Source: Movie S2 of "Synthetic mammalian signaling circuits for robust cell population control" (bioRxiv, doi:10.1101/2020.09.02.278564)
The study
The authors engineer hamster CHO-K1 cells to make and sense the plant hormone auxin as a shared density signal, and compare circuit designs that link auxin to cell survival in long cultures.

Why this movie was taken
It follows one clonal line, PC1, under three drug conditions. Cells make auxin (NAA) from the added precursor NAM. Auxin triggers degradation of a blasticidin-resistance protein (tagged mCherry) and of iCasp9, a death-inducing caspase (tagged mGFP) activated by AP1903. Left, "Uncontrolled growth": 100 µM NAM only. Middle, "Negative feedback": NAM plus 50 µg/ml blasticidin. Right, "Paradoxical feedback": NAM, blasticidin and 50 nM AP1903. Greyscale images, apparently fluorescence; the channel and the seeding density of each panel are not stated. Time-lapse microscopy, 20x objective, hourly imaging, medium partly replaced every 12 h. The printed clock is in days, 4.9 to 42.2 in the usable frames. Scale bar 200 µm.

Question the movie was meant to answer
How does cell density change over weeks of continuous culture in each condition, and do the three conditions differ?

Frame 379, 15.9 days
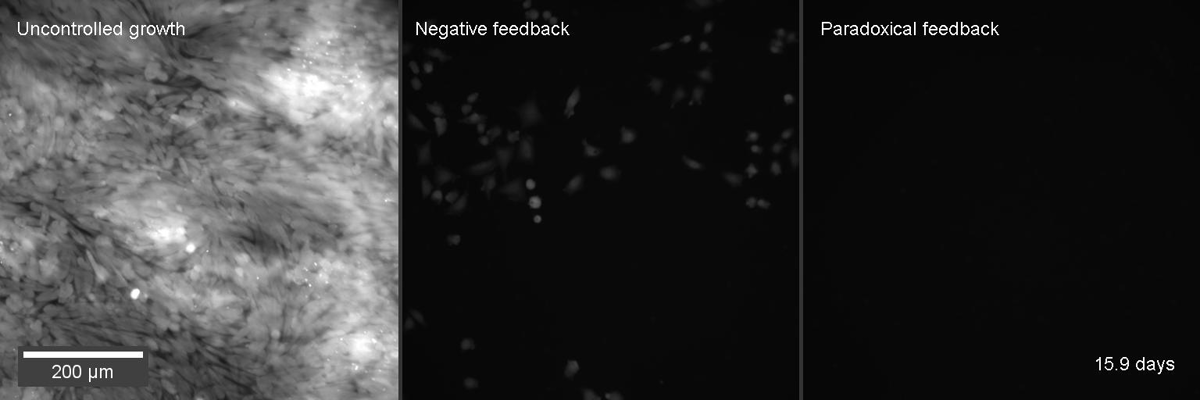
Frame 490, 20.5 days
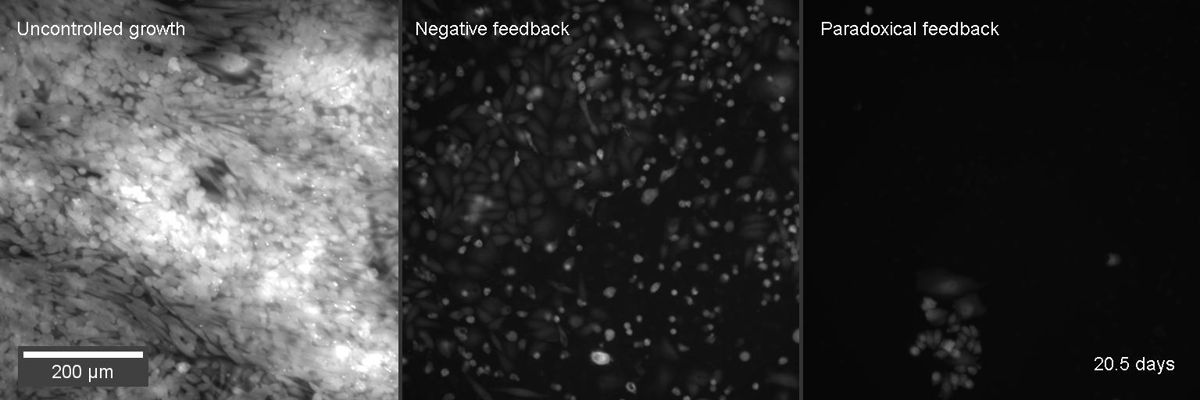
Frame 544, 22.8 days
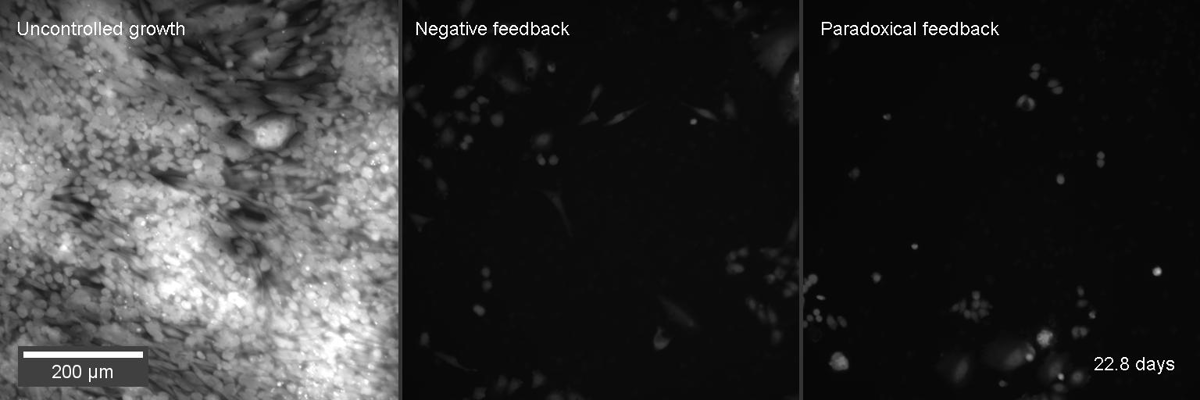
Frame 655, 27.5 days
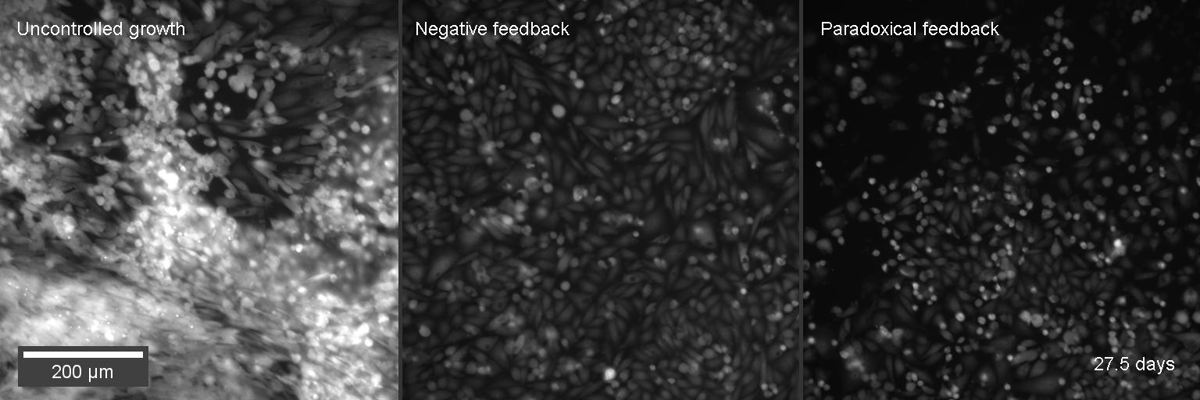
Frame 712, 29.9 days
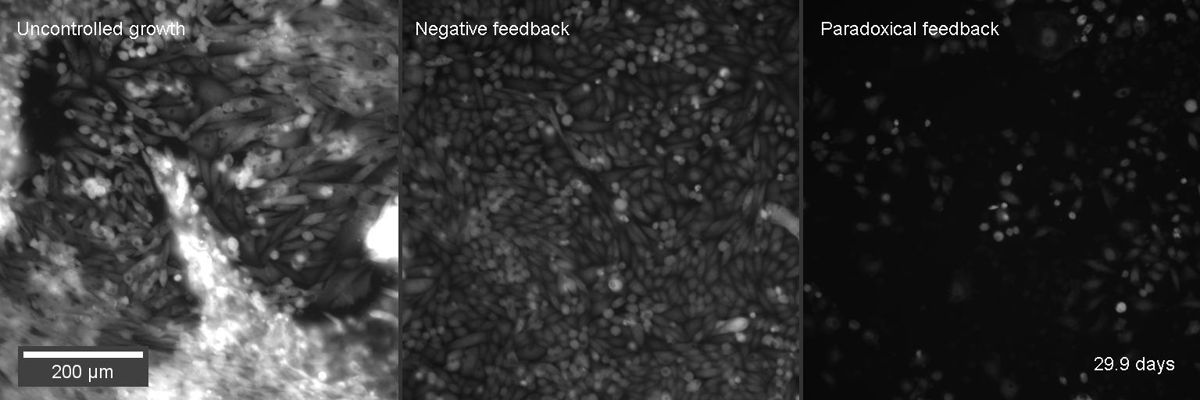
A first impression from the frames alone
The sheet that stops crashing is built from differently shaped cells than the sheet that died. Seen: the second sheet is mostly small, oval to polygonal cells. After the crash, many survivors are spindle-shaped. The third sheet starts as evenly spaced, elongated cells and then survives to the end. The notes record the shape but do not treat it as a mark of escape. Inference: a spindle-shaped, loosely cohesive subpopulation may have come through the second kill and taken over, so shape could be an early visible marker of the escape lineage. Alternative: low density or sublethal blasticidin elongates any CHO cell, and the third sheet kept that shape while filling.

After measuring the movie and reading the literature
Cells regrow stretched after crash, then round up
In one filmed field, the hamster cells that refill the dish after the second die-off are longer than those of the previous sheet at the same crowding, but the difference fades within about a week while the dish stays full, so shape does not visibly mark the sheet that survives.

The tests that would decide the lineage claim, tracing survivors and rechallenging elongated and compact clones, cannot be run on these files. Everything below concerns one field of one culture.

The shape difference is real. At matched object counts between 150 and 650 per field, 23 of 23 sheet-three frames have a higher median aspect ratio than all 11 sheet-two frames; ranges touch below and above those counts. Half-maximum outlines agree, 8 of 8 frames against 8 of 8, with a smaller gap. Synthetic ellipses are measured accurately. Sheet-three cells are also more evenly dispersed until the field fills. The naive first sheet is less clear: below sheet three by whole-field count, overlapping it by local crowding and by the second outline method. Sheet two may therefore be the unusually round one.

The inference that shape marks the escape lineage is not supported in its lasting form. Aspect ratio falls from 2.06 on day 23.9 to 1.52 on day 29.9, then stays near 1.47 while the culture remains confluent. At 650-760 objects the surviving sheet (46 frames, 1.48) matches the sheet that died (7 frames, 1.50). Sheet three also expanded more slowly in this field (0.87 against 0.65 days per doubling, confounded by migration and death). Whether late cells would elongate again when sparse is unknown, because the field never empties again.

The best account, about even odds, is a transient state of survivors and their early descendants. All 9 grid squares are elongated on day 25 and all 9 compact by day 31. The trigger is untested. Several results do not favour a general crash response: the first paradoxical survivors are round, Movie S1 has only 14-24 elongated early objects with scattered later values, and NAM-only patches reach just 1.57-1.68. Replacement of spindle cells by compact survivors would give the same decline, and compact and elongated cells do coexist on day 23.

The paper reports the escape and, for 4 of 4 negative-feedback wells, reduced auxin response at the endpoint. I found no mention or plot of shape in its text, supplementary PDF, or Figs 4, 5, 6, S3 and S5; confluence was scored by pixels. The nearest known result opened is a spindle-shaped drug-resistant ovarian line whose shape is separable from resistance (PMC9374625). What remains new is a measured, temporary elongation in one regrowth. Measuring days 22-26 in the other 11 positions and the other wells would show whether it precedes escape.

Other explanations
1. Several survivor lineages differ in shape and compact ones outgrow or overlie spindle ones, or escapers are spindle-shaped only when sparse; about 28%. For: compact and elongated cells coexist on days 23-24. Against: near-uniform decline across 9 grid squares, which is not lineage tracing. Not excluded.
2. Low density alone; about 10%. For: AR falls as the sheet fills. Against: at matched object count, 23 of 23 sheet-three frames exceed all 11 sheet-two frames.
3. A permanently spindle-shaped escape lineage that takes over; about 7%. For: timing, and the sheet persists; all 4 negative-feedback wells in Fig 6C lost auxin responsiveness. Against: at 650-760 objects the persisting sheet (46 frames, AR 1.48) matches the sheet that died (7 frames, 1.50); half-maximum agrees (late 1.37-1.45, 4 frames; sheet two 1.36-1.45); slower apparent growth.
4. Segmentation, display or field artefact; about 5%. Against: visible by eye, two segmentations, synthetic test, no repeated frames among those sampled. Remaining risk: late multilayers may hide long cells beneath round ones.
NAM-only control: aligned elongated cells are visible in the multilayer without blasticidin, but measured exposed patches give only 1.57-1.68 (4 frames, 44-84 objects), against 1.49-1.62 on days 6-7. So the control does not reproduce the day-24 peak.

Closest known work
Nearest opened: PMC9374625. A drug-resistant ovarian line is spindle-like, and ZEB1 knockdown rounds the cells without restoring cisplatin sensitivity. Same: spindle shape accompanies drug survivors yet need not mark resistance. Differs: stable cancer line, EMT, no live crash and regrowth. What is left as new is only the measured, transient elongation during one regrowth of an engineered CHO culture.
PMC3964212 (opened): ERG-induced spindle leukaemia cells with chemoresistance; differs in being transgene-driven.
Source preprint 10.1101/2020.09.02.278564 (opened): same movie and escape, no shape.
PMC8287960 (not opened, search opening only): blasticidin S inhibits mammalian translation; not a shape result.
PMC9203854 (not opened, search opening only): reversible drug-tolerant persister state; no shape data seen.
Searches on CHO shape with density, clone or blasticidin returned no close match.

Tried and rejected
Density-only explanation (matched counts). Bright round dying/mitotic cells lowering sheet-two AR (contrast remains). Segmentation bias. One expanding compact patch (grid declines together; not lineage tracing).
Inconclusive: exposed patches of the uncontrolled panel; Movie S1 as repeat. A check returned no output and was discarded.
Went against a crash-specific reading: round first paradoxical survivors, fairly long sheet-one cells at middle local density, modest elongation in the paradoxical panel on day 39 (30% above AR 2) without an emptied field.

